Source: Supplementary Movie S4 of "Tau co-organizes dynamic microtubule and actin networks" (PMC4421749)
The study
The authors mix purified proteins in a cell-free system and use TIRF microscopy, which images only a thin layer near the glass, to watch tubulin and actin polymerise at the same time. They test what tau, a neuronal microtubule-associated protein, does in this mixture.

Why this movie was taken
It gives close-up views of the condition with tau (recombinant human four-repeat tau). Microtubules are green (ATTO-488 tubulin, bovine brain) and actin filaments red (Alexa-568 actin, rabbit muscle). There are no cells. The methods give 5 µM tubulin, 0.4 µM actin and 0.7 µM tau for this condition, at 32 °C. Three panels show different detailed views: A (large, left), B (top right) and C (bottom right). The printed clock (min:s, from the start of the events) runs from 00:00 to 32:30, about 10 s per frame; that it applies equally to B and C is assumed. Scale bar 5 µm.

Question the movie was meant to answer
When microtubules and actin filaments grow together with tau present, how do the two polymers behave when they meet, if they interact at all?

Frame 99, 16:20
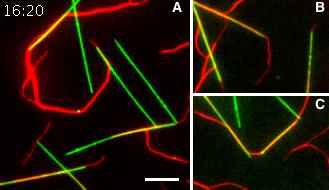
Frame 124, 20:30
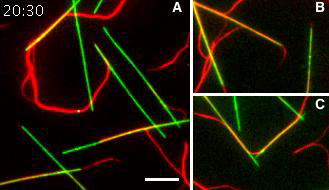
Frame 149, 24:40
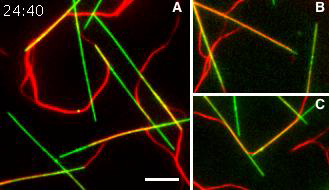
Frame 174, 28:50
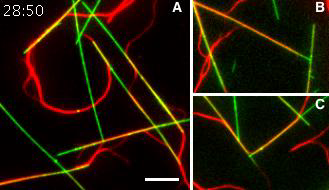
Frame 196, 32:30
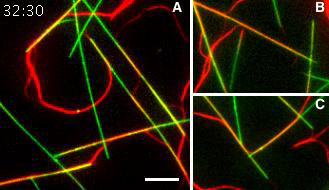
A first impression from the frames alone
Shrinkage stops, and regrowth starts, exactly at the actin bend, where a second microtubule end also sits. Seen: the bare extension (about 4.6 µm) retreats from its tip between about 26:30 and 27:10, stops at the vertex where actin overlap begins, then regrows to about 4 µm by 32:30. It is the only large depolymerisation I see in the three panels. New point: by about 22:10-26:00 the neighbouring composite's tubulin had also grown into this vertex, so the stop site is both an actin-overlap boundary and a microtubule-microtubule contact. Inference: dense tau bridges to actin, the tubulin contact, or a GTP-tubulin or damage site could each cause the rescue. The microtubule contact is a confound for an actin-rescue interpretation.

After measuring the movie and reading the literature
Microtubule shrinks back to actin bend, then regrows
In one event, a microtubule tip that had grown past a bend in an actin bundle shrank to within about a micrometre of the bend in about 40 seconds and then regrew; the cause is untested, the lost stretch carried a thin actin filament rather than being bare, and three similar rescues occur away from actin in the tau-free control movie.

What could not be tested comes first: why the microtubule stopped shrinking where it did. There is one event, and none of the movies offers tau and microtubules without actin or enough rescues to map. Everything about cause below is inference.

Microtubules alternate between slow growth and fast shrinkage; a return to growth is a rescue. In panel C a microtubule grew 4.4 um past the bend of an actin bundle at 0.45 um/min. After 26:30 it retreated at about 7.5 um/min, was near the bend by 27:10, and regrew to 3.75 um. Its neighbours kept their brightness, so focus loss does not explain the event.

Two parts of the first description need correcting. 'Exactly at the bend' is too strong: the tip moves 1.2 um per frame, and a dim stub then flickers, reading 0.2-0.9 um beyond the bend, or slightly inside the overlap at a stricter threshold. The stop is within about 1 um. Nor was the extension bare. Its red-to-green ratio reached 0.49 against about 0.2 on a bare neighbour, and shrinkage left a thin, waving actin filament that the regrowing tip straightened again. The place is a boundary between one filament and a thick bundle.

The first reader's confound is genuine. The right-arm microtubule end had reached the vertex by about frames 145-150, and the junction brightened after frame 165. A third microtubule's contact upstream became visible about when shrinkage began.

In the tau-free panel of S2, three shrinkages (two apparently on one microtubule) ended in rescue without actin at the rescue point, one of them several micrometres short of a crossing. Rescue therefore requires neither actin nor contact. Tubulin there is four times more concentrated and tau is absent, so frequencies cannot be compared. I found no clear repeat in S5 or S6; S3 was not properly tested.

Against my reading: 1 of 1 shrinkages in this movie did stop within about 1 um of a special place. Growth is also slower than the paper's 1.28 um/min, unexplained.

The source paper measures growth only; Fig. 2e appears to show this scene but ends at 17:40, before the retreat. The nearest opened paper, on anillin, reports enhanced rescue and actin carried by shrinking ends; vimentin filaments also promote rescue.

Conclusion: probably ordinary dynamic instability (about 60%), with bundle or contact rescue open. What is left as new is one instance of an actin filament released by shrinkage and re-captured by regrowth with tau present.

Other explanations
(1) Dense tau-actin bundle stops shrinkage (about 17%; untested). For: 1 of 1 stops within about 1 um of where thick overlap begins. Against: a single actin filament on the lost stretch did not stop shrinkage, so it would need bundle density; S2 rescues need neither tau nor overlap.
(2) Contact with the right-arm microtubule end or lattice damage (about 13%; untested). For: contact from about frame 148, and a bright junction spot after frame 165. Against: n = 1; the frame-157 rescue in S2 is away from a crossing.
(3) Mechanical load from the actin bend (about 5%): the bend looks rounder by eye after retreat (not measured).
(4) Loss of focus rather than depolymerisation (about 3%): against it, progressive retreat over four frames and slow steady regrowth. Local tilt of the stub does blur the exact stop.
(5) Regrowth of a different microtubule (about 2%): the regrown stretch is collinear and of similar brightness, and the vertical microtubule's tip spot moved only about 1 um.

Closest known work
Nearest opened: PMC12402178 (anillin; passages read): a crosslinker that raises rescue frequency, with actin filaments captured and carried on growing and shrinking ends. Same: actin linked to dynamic microtubules, with rescue. Different: another protein, and here the filament stays behind as a tail. PMC4421749 (source, opened): same movie, coupled growth only. PMC8213705 (vimentin; passages read): another filament promotes rescue by direct contact; no actin or tau. PMC5719408 (tau-actin crosslinking; passages read): no rescue data in the matched passages. Abstract openings only: PMC3260198 (GMPCPP islands cause rescue), PMC7280784 (CLASP repair), PMC9589210 (tau patches), PMC10011731 (CLASP2 and actin on microtubules). Left as new: one instance of a tau-linked actin filament released by shrinkage and re-captured by regrowth; no rescue mechanism.

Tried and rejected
Whole-event focus artefact: rejected, other arms keep intensity. Other shrinkages in panels A-C: the larger detector hits viewed are lateral swings. First threshold for other movies was too high and found nothing; lowered, it recovered the S2 events. S5 frames 191-208: not counted, green vanishes and returns along the whole stretch at once. S6 hits at 98-103 and 44-46 looked like lateral or bundling changes. S5 226-227: sudden loss of a long stretch, no regrowth before the movie ends. The S3 strips fell on the actin panel, so S3 is untested. The tip tracker failed on S2 event 2. In S2 event 2 short actin pieces touch the microtubule briefly, away from the rescue point. Unexplained: growth and regrowth here (0.45, 0.65 um/min) are about half or less of the paper's 1.28 um/min, and regrowth is faster than first growth; the panel scale or which end is growing may differ. Video compression near the bright bundle could inflate the red/green ratio; the visible tail does not depend on that ratio.

